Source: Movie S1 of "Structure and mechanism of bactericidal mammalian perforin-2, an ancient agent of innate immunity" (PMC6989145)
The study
Perforin-2 (PFN2, MPEG1) is an immune protein of macrophages and other phagocytes, thought to act against engulfed bacteria by forming pores in their membranes. The authors study how it assembles and works, using cryo-EM, X-ray crystallography, high-speed atomic force microscopy (HS-AFM) and functional assays.

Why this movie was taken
It is part of the HS-AFM description of PFN2 assembly on surfaces. No cells are present. Purified wild-type mouse PFN2 ectodomain, made in HEK293 cells, was added as monomers (0.043 mg/ml) to freshly cleaved, atomically flat mica for 5 min, without a lipid bilayer. The sample was rinsed and imaged in buffer; the stated HS-AFM buffer is pH 7.5. There is no fluorescent label: colour appears to show surface height, with brighter meaning higher (no colour key is given). Single panel, apparently drawn as a relief surface. The printed clock runs from 0 to 105 s over 22 frames, about 5 s apart. No scale bar is visible.

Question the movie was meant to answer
What assemblies does PFN2 form on bare mica, and do their shape, completeness or position change over time?

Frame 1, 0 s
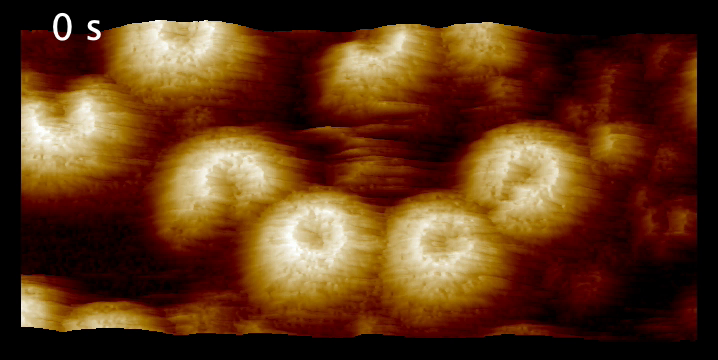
Perforin-2 has already assembled on the mica by the first frame, so the movie opens on finished or stalled oligomers rather than on free monomers. Each subunit carries a MACPF domain, the fold that complement and perforin use to punch membranes. In this family, subunits dock side by side into an arc or ring, the prepore. Helices in each MACPF domain then unfurl into hairpins that form a β-barrel through the bilayer. In macrophages, phagosome acidification is thought to trigger that second step. Here there is no bilayer to pierce and the buffer is pH 7.5, so the experiment isolates assembly: which oligomers form, and whether they grow, close or move.

At least two complexes look like closed rings around a central depression, and a third, beside them, is closed or nearly so. Another is clearly an arc with an open side, and those at the borders are cut off. Tip broadening thickens the walls and narrows the lumens, so small gaps could be hidden. Low, small patches among the rings are probably monomers or short oligomers. Streaks in the gap between assemblies suggest loosely held protein shifting between scan lines, though tip instability could look similar. Coexisting arcs and rings suggest that some assemblies stopped before closing, but one frame cannot show whether they are still growing.

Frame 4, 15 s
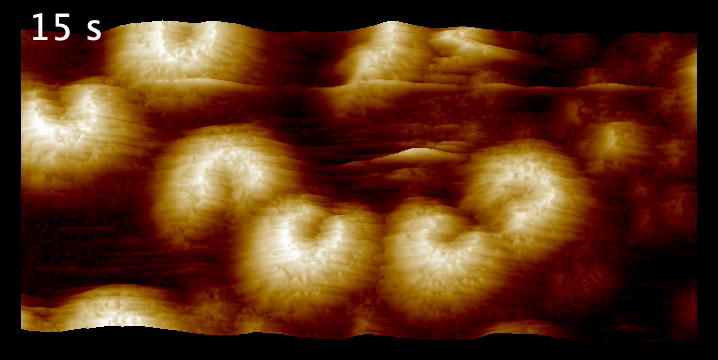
Perforin-2 assemblies that looked closed now show gaps, so a ring-like outline on bare mica does not guarantee a locked, complete oligomer. The complex I called closed or nearly so, the third of the group, shows a notch by 5 s; at 10 s that side is smeared by streaks, and at 15 s it is an arc. It also moves as a unit, by about a fifth of its width between 5 and 15 s, while the other large complexes hold their places, so this is not stage drift. The two neighbouring rings look closed through 10 s, then both show a notch on the same side at 15 s. In the ring nearest the third complex, that notch points roughly at the third complex's own open side.

Subunits there may have detached, swung aside or sunk, perhaps pushed by the tip, since no bilayer anchors the oligomers. On lipid at pH 7.5, ring openings are almost never seen (PMC9418332), so weak mica contacts or the tip are likelier causes than spontaneous opening. But two matching notches appearing in one scan that also carries a full-width disturbance could instead mean that the tip changed and exposed gaps it had hidden. Persistence in later scans would not by itself separate the two.

The long-standing arcs keep their openings, with no sign of closure. Between complexes, one rounded assembly breaks into streaks and a patch appears only at 10 s, strengthening the case for loosely held, mobile protein.

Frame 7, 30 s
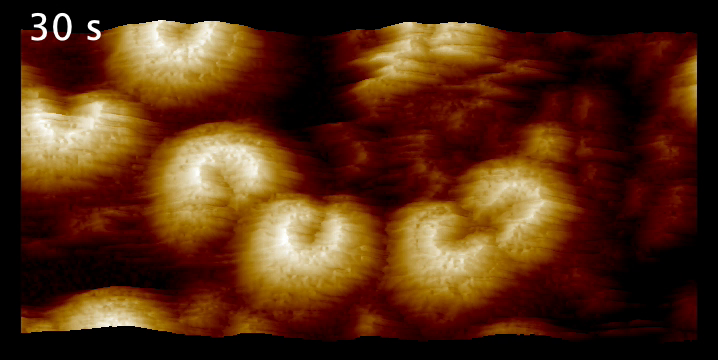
Perforin-2 oligomers on mica keep adjusting both shape and position. The central complex stays notched, but its opening narrows, from roughly 50° of the ring at 15 to 20 s to about 35° at 30 s. Its ringlike neighbour keeps an opening at least that wide throughout. Notches that appeared together therefore no longer behave together, which weakens a tip change as the whole explanation for both.

The third complex, now an arc, changes outline along a scan-line step at 25 s. By 30 s it has moved again by about a tenth of its width, toward the partner whose open side it already faced. Their centres, about one complex-width apart through 10 s, are now clearly closer than that. Two intact rings could not approach so far without overlapping, so the arcs probably nest through their openings. The other large complexes barely move, so this is not stage drift; probably the arc is weakly adsorbed and nudged by the tip.

A low patch, probably a monomer or short oligomer, sits apart until 25 s. By 30 s a similar patch lies against the arc's outer wall, having slid there or been replaced. Because it is not at the arc's open end, this is not visible subunit addition. The assembly at the upper border, torn into streaks at 30 s, also looks loosely held.

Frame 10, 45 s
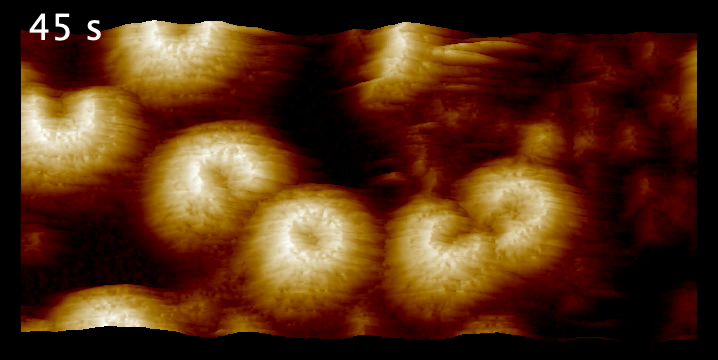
Perforin-2 oligomers can regain a closed outline on bare mica. The central complex's notch is down to a slit at 35 s; by 40 s its wall runs right round a central depression, and it remains closed at 45 s. The gap had been shrinking scan by scan, so closure looks gradual, as if the ends flexed back together, rather than one abrupt tip recovery. Small pieces filling the gap would also fit, but none is seen docking. The partner ring keeps its notch in the same scans, so a tip that blurs all gaps again is a less complete explanation, though a narrow gap could still be hidden.

The arc on the central complex's other side has filled in partly, its wide opening reduced to a narrower slit. The third complex keeps its open side toward its partner. Completeness therefore varies locally, without implying membrane insertion.

The upper-border assembly spreads at 40 s and is compact but streaked at 45 s, so it is still mobile. The low patch stays beside the third complex without visibly joining it.

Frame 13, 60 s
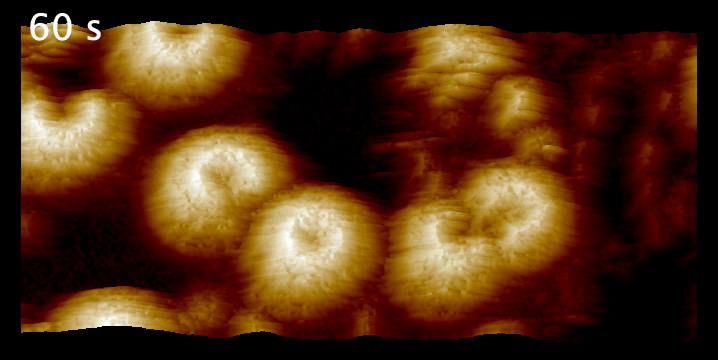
Perforin-2 is still redistributing on the mica, mainly as loose pieces rather than through ring growth. The upper-border assembly stays compact but trails streaks at 50 s. By 55 s it is broader and displaced toward the third complex, and it is still ragged at 60 s. In that same 55 s scan a new, taller patch appears just beyond the low one and persists at 60 s. It is probably a short oligomer, either shed by the shifting assembly or swept in from nearby, but its path is not resolved between scans. A second patch shows up between the two border arcs.

None of this material visibly docks onto an open end. The central complex keeps its closed outline through all these scans while the arc beside it keeps its slit, so that difference is stable for now. The third complex stays open toward its partner, about three-quarters of a complex-width away. At 60 s the partner's opening starts to narrow, with streaks across one wall, so that arm may be bending over; a single streaked scan cannot establish it.

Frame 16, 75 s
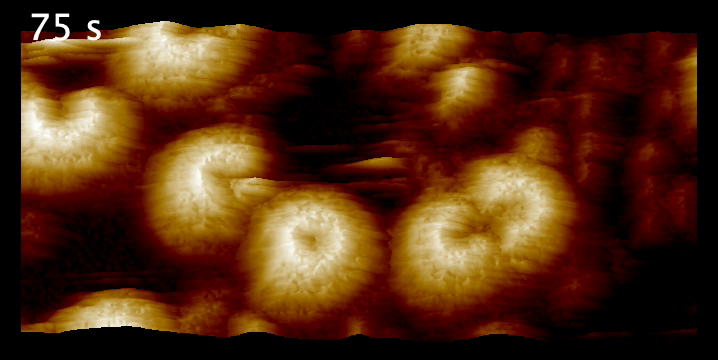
Perforin-2's slit-bearing arc, next to the central complex, changes abruptly here, so a nearly complete oligomer on mica is not mechanically secure. It keeps its shape through 70 s. At 75 s the wall facing the empty gap is shortened and cut off along a scan line, with a small fragment beside it, while the side that carried the slit still looks much as before. The scan probably straddles the change. The fragment may then be the last of that arm recorded before it moved, rather than a detached piece. Streaks and a raised, smeared patch in the gap in that same scan would also fit a run of subunits breaking loose and being dragged by the tip. One scan cannot separate a displaced arm from a lost one. The central complex stays closed throughout, so a tip change alone is unlikely.

The facing pair draws into a tighter unit: by 65 s the partner's opening has narrowed markedly, and the two arcs curve round a shared hollow through 75 s. Their walls touch, but nothing shows that their ends have bonded.

The taller patch stays put through 70 s, then lies closer to the upper-border assembly at 75 s, while the low patch remains against the third complex. They therefore move separately, and neither visibly extends an oligomer.

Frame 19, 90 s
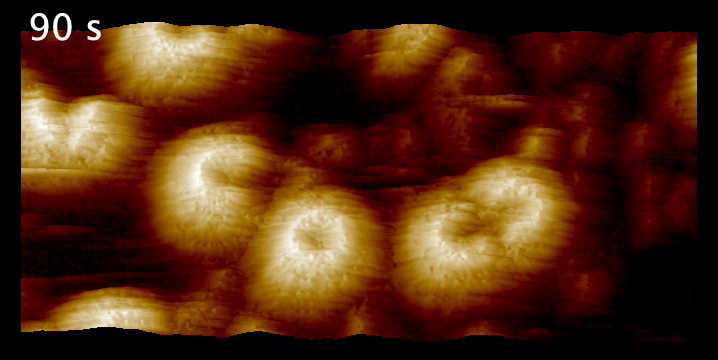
Perforin-2's disturbed arc settles into a new orientation rather than remaining a broken version of the old one. At 80 s the stray fragment is gone, the old slit is filled, and the open side faces the empty gap, about 50° round from where it was. It stays there through 90 s, with no clear narrowing. The opening is no wider than before the 75 s scan, so the arc most simply pivoted in place. Loss of subunits at one end with filling at the other is possible, but would need two matching changes. The tip probably supplied the push, because the arc has no lipid to hold it.

The taller patch breaks into streaks at 80 s, shrinks by 85 s and leaves only low, diffuse material at 90 s, so it probably fragmented or detached. Low patches appear in the gap from 80 s and persist, perhaps as debris. One low sheet lies against the outer wall of the facing pair only at 80 s and adds nothing to it.

A border arc, steady until 85 s, is distorted at 90 s and cut off along a scan line, suggesting it shifted mid-scan. The facing pair remains pressed together with openings facing; the walls seem more continuous, but tip broadening prevents calling this fusion. The central complex stays closed.

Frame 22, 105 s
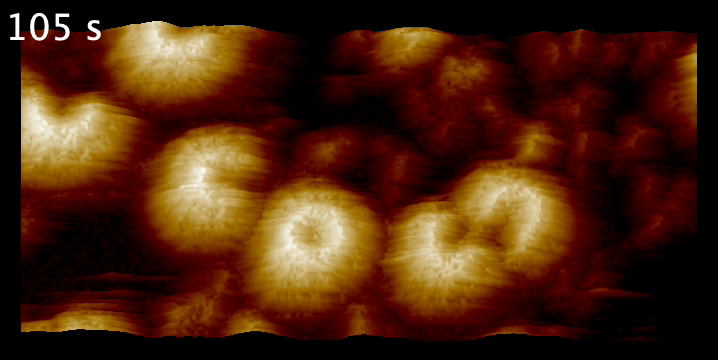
Perforin-2 ends the movie as a mix of one ring and several unfinished arcs, so assembly makes no visible net progress in 105 s. The facing pair shows this best. At 95 s their walls run together into an S, but by 100 s they separate, and at 105 s two distinct arcs again face each other. The continuity I noted at 90 s was therefore contact or blurring, not fusion. As they part, the third complex's opening turns by about 30°, and its partner shifts toward the central ring, then moves most of the way back by 105 s. Both arcs probably pivot and slide on weak mica contacts, nudged by the tip, without their ends bonding stably.

The border arc is restored by 95 s, so its 90 s distortion was temporary. The central complex stays closed. The arc that turned beside it keeps its new orientation and its opening, with a scan-line step across its wall at 105 s. A patch rises beside the upper-border assembly at 95 s, then lowers, while an assembly cut by the lower border loses height and area. Loose protein thus still shifts without visibly extending an arc. Without lipid, none of this reports pore formation.

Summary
Perforin-2 ectodomains dock side by side into arcs and rings. In cells, such prepores are thought to refold into membrane-spanning β-barrels when the phagosome acidifies; bare mica at pH 7.5 shows only assembly. Oligomers are already present at 0 s, some apparently closed and others open. By 15 s three ring-like complexes show gaps, though a tip change could have exposed the two that appear together. The central complex's gap then shrinks scan by scan and is closed from 40 s to 105 s. A second complex stays open. The third shifts toward it in two steps (5–15 s and 25–30 s), bringing two open sides closely together; they look joined at 95 s and separate by 100 s. The slit-bearing arc on the other side of the central ring is disturbed at 75 s, and from 80 s its opening points about 50° away from before, most simply because the arc pivoted. Loose pieces, probably monomers or short oligomers, come and go without visibly docking. Finished or stalled oligomers therefore flex, slide and turn, probably with tip nudging, without net progress toward complete rings.

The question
Partly answered. Wild-type perforin-2 forms both arcs and ring-like oligomers on bare mica without lipid (0, 60 and 105 s), as later HS-AFM also found (PMC9418332). Position and orientation change: one arc shifts as a unit by about a third of its width (5–30 s), another turns (75–80 s), and small pieces move or vanish (55–90 s). Apparent completeness also changes: rings open by 15 s, and the central one recloses gradually by 40 s. The movie does not resolve subunits or show one docking, so bending, subunit exchange and tip effects remain possible. It starts after assembly, has no scale bar, and says nothing about pore formation.

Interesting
1. Arcs curve much like the closed ring (0, 60 s). The subunit interface may set curvature before closure, making arcs unfinished rings. Moderately sure: cryo-EM finds perforin-2 oligomers of many subunit numbers in solution at pH 7.5 (PMC9713709), but tip broadening hides true radii here. On lipid at pH 7.5, HS-AFM found more than 90% complete rings (PMC9418332), whereas liposome cryo-EM found mostly arcs (PMC9713709), so surface and protein supply may decide who finishes. Test: count subunits on mica and on fluid bilayers loaded with the same protein.

2. Two open sides already face each other at 15 s, draw together by 30 s and touch without lasting fusion (95–105 s). Their centres come closer than one complex-width, so the openings let the arcs nest. Their ends may be misaligned by adsorption, or unable to bond once formed. Low confidence, with one pair and a possible tip influence. Test: survey many pairs at varied imaging force, and on fluid bilayers, where arcs might align.

3. The central gap narrows over about 20 s before closing, while its neighbour's does not. The oligomer may be a springy ring whose ends relax slowly against mica. On lipid at pH 7.5 such openings are almost never seen, and at low pH each lasts no more than one 200 ms frame (PMC9418332), so slow closure may reflect drag or tip damage on mica. Low to moderate confidence. Test: track gap width against imaging force, and cross-link subunit interfaces to see whether gaps stop changing.

